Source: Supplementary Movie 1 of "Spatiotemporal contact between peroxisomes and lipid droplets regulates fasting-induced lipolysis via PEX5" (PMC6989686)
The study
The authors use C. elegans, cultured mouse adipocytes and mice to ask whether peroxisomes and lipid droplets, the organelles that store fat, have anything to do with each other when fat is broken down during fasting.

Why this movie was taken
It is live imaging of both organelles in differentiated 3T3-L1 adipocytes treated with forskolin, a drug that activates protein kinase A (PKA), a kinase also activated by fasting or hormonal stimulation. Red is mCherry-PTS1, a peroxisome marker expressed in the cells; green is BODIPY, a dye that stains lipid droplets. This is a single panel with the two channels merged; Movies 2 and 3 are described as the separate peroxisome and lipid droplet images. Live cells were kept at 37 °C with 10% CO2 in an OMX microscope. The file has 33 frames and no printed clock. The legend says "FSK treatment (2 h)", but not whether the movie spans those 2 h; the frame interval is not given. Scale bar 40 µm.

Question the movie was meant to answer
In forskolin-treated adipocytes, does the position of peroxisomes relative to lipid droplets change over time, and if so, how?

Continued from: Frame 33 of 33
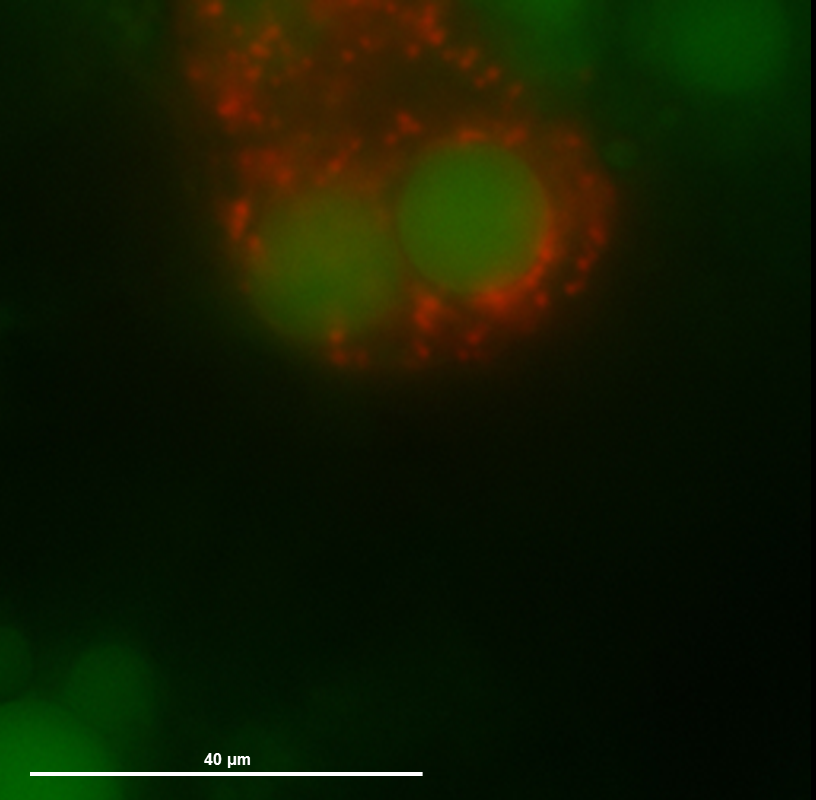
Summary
A fat cell stores triglyceride in droplets, and lipases release fatty acids at their surface, some of which peroxisomes can oxidise. In adipocytes generally, forskolin raises cAMP and PKA starts this lipolysis. Only frame numbers are available as times.

At frame 1, mCherry-PTS1 peroxisomes were scattered through the cytoplasm, some already beside fat. Through frame 7 they reshuffled without clear gain. They entered the channel between the lower droplets by frame 11, but that cluster dispersed by frame 15 as an arc re-formed around the lower right droplet, without net accumulation. Association with that droplet rose at frames 18 to 19, and by frame 23 it had shifted from the underside to the outer side. By frame 27 the rim had widened and peroxisomes formed inner and outer strands; by frame 31 a crescent lay beneath the droplet, and by frame 33 it had become a band at the lower outer margin. This suggests transport plus local, reversible retention. The cell and droplets also moved, and the lower left and top droplets blurred or left view.

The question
Partly. Peroxisome position does change, and more mCherry-PTS1 lies along the lower right droplet late in the movie than at the start. Within 1.5 µm of it, signal stays at 1.1 to 1.2 times the cell average through frame 17, reaches about 1.25 at frames 18 to 23 and peaks near 1.4 at frames 31 to 32. The lower left droplet shows no net gain, but it blurs. Frames 27 to 33 argue best against crowding, because an inner band stays beside fat while the cytoplasm widens. However, counting only sharp puncta, the share near the right droplet peaks at frames 18 to 19 (about 27%, from 15%) and is 16% at frame 33, so the late gain lies in continuous bands that partly out-of-focus signal could thicken. Many peroxisomes remain elsewhere. One labelled cell, one reliably focused droplet and changing focus prevent a cell-wide conclusion. Without an untreated control or a known forskolin start, the movie cannot show that PKA causes the gathering, and it cannot resolve membrane contact.

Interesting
First, peroxisomes occupy arcs rather than the whole surface of the lower right droplet, and the arcs shift (frames 15, 23, 27, 33). Local surface domains or nearby microtubule tracks might hold them; in other mammalian cells peroxisomes move on microtubules (PMC5888202), and droplet spastin can bind peroxisomal ABCD1 (PMC8477659). The patchiness is fairly certain, the cause is not; volumetric imaging with labelled ATGL, perilipin and microtubules, then nocodazole, could test it.

Second, the inner and outer strands separate as the rim widens (frames 27 to 33), suggesting one tethered and one free population. I am moderately confident; single-peroxisome tracking and electron microscopy for contacts would test it.

Third, the droplets may have shrunk slightly. The right holds about 16 µm through frame 19, then narrows to about 15.3 µm by frame 26 while staying sharp, after peroxisomes had begun to gather. The left goes from over 18 to about 17 µm by frame 19, then blurs too much to trust. Since volume scales with the cube of diameter, this could be real lipolysis, or a section away from the equator. Confidence is low; z-stacks plus glycerol release, with an ATGL inhibitor and an untreated control, would decide.

